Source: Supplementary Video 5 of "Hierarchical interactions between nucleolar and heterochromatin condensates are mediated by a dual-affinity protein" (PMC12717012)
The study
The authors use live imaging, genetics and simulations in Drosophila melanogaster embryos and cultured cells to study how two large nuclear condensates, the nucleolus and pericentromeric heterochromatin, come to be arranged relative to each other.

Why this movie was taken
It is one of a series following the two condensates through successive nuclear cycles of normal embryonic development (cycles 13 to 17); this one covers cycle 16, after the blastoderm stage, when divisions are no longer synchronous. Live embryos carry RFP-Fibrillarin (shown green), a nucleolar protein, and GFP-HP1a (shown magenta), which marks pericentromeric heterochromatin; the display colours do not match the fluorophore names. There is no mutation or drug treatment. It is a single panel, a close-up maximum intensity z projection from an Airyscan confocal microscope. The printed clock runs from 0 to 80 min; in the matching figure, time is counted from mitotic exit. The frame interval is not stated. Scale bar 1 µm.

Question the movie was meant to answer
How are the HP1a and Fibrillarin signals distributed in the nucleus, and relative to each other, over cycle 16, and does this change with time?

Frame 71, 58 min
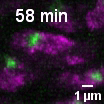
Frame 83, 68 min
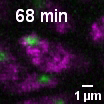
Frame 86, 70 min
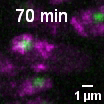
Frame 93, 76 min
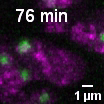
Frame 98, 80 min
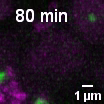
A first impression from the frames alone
Heterochromatin disperses before the nucleolus at the end of cycle 16, and a Fibrillarin remnant is left in uniform HP1a. Seen: at 76 min HP1a is largely haze beside one dense bar while the Fibrillarin body is still compact. At 78 min HP1a is almost uniform over a rounded nucleus about 5 µm across, but a dim Fibrillarin spot remains. At 80 min the spot is gone. A second cell at 80 min shows diffuse HP1a around a small dim Fibrillarin body, the same intermediate state. Established: HP1 release and Pol I shutdown are under separate mitotic kinase control in other systems. Inference: the nucleolus does not need an intact HP1a condensate to hold together for the last few minutes, so the two bodies probably have separate disassembly triggers.

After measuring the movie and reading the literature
Most heterochromatin disperses before the nucleolus shrinks away
In ten of the eleven fly embryo nuclei measured as they entered division, most of the clustered heterochromatin marker spread out while a shrinking nucleolar spot was still visible, an order the paper's own Figure 1 shows without comment.

The claim needs full z stacks, fast sampling, an envelope marker and kinase inhibition to show cause; none is available. The test I could add, the order of final disappearance, came out against a clean sequence. In cycle 13 at 13 min more clustered HP1a than Fibrillarin is left (6.5% v 1.6%), with less HP1a in only 1 of 9 nuclei. In cycle 15 a faint HP1a patch lasts as long as the Fibrillarin spot.

What stands is a lead in bulk loss, in 10 of 11 nuclei followed. When a fly embryo nucleus enters division, most clustered HP1a spreads through the nucleus while a shrinking Fibrillarin body can still be seen.

Cycle 16, 1 of 1: at 76 min HP1a is loosening but keeps a full-brightness bar, so "largely haze" is too strong. At 78 min HP1a is nearly uniform (CV 0.25, from 0.51) and the Fibrillarin spot is at 43% of its previous peak. At 80 min the spot is at noise. These are three samples 2 min apart. Two cycle 16 neighbours and one cycle 15 neighbour show the same intermediate.

Cycle 15, 1 of 1: HP1a falls to about a quarter by 70 min while Fibrillarin keeps 72%. One step against this, 64 to 66 min, shows both falling together before Fibrillarin recovers, so depth or focus varies.

Cycle 13, 8 of 9 nuclei in one embryo: over about 1 min clustered HP1a falls to 18% and Fibrillarin to 56% (p = 0.008 at four thresholds). The uncorrected brightest-pixel measure is not significant (p = 0.16).

Depth loss is unlikely, because in cycle 13 median nuclear HP1a is unchanged while clusters vanish. Bleaching is unlikely, because neighbours stay bright. Detection bias is not fully excluded.

Mechanism is untested. Separate triggers are not shown; one signal with two thresholds, or faster HP1a exchange, fits overlapping losses at least as well. That the nucleolus does not need HP1a remains inference.

The source text passages say only that both dissolve in mitosis, and the review file gives order of formation. Fig. 1b, under "HP1a and Fib foci disappear", displays the intermediate in cycles 13 to 16. Extended Data Figs 1 and 2 do not show this event. In chick cells the order of departure from chromatin differs, by another assay. Two likely prior papers could not be read. This is real, modest, and already on display in the source figure.

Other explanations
1. One mitotic signal with two thresholds, or faster HP1a exchange, rather than separate triggers: more likely (about 60% v 25%, my judgement). For: the losses overlap. Untested.
2. HP1a mass leaves the imaged depth (about 5%). For: projection of unknown depth; cycle 15 dip and recovery of Fib at 66-70 min. Against: HP1a becomes uniform over the whole nuclear disc; cycle 13 median HP1a unchanged as clusters go. A volumetric test cannot be run.
3. Detection bias (about 15%). For: Fib sits on a dark background and HP1a on haze; uncorrected brightest-pixel test p = 0.16. Against: clustered-signal result holds in 8 of 9 nuclei at four thresholds.
4. Bleaching or display scaling (<3%). Against: neighbours in the same frames stay bright and compact.
5. The 78 min spot belongs to another nucleus (about 10% for that one cell; 2 min jumps make identity uncertain). Against: the spot lies inside the disc, and the state recurs in other cells.

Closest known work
Nearest, opened: PMC12717012 (the source). Same markers and cycles; Fig. 1b shows the intermediate state. What is left as new is only the measurement: 10 of 11 nuclei for bulk loss, and the reversal for the last specks.
PMC8823707 (opened at HP1 and heterochromatin passages; nucleolar result from the abstract): chick cells; pre-rRNA processing factors leave chromatin early in prophase, HP1 alpha after nuclear envelope breakdown. Different species and assay, so not a direct contradiction.
PMC5852645 (abstract only): HP1 and the Aurora B complex before mitotic entry; no nucleolar timing.
PMC6382350 and PMC3019107 (opened at keywords): fly prophase and mitotic chromosomes; no HP1a against Fib timing in the passages returned.
PMC6022742 and PMC6446540: recalled as relevant, not in the open collection, untested.

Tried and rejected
Complete order (all HP1a gone, then Fib): rejected; residual HP1a is larger than residual Fib in cycle 13 at 13 min in 8 of 9 nuclei at thresholds 2-4 and 7 of 9 at threshold 5. My background correction with 13 min values uses frames that still hold HP1a specks, so it favours the claim; I now rely on uncorrected clustered signal. My earlier statement that significance depends on correction was true only of the brightest-pixel measure (p = 0.16 uncorrected, 0.008 corrected). Raw p99/median has a noise floor near 1.5. Cycle 15 Fib values at 72-74 min in a check hit the scale bar, and the 72 min value in a check was mis-centred; a check replaces them. Missing tests that cannot be run: full z stacks, faster sampling in cycles 15-16, an envelope marker, kinase inhibition.

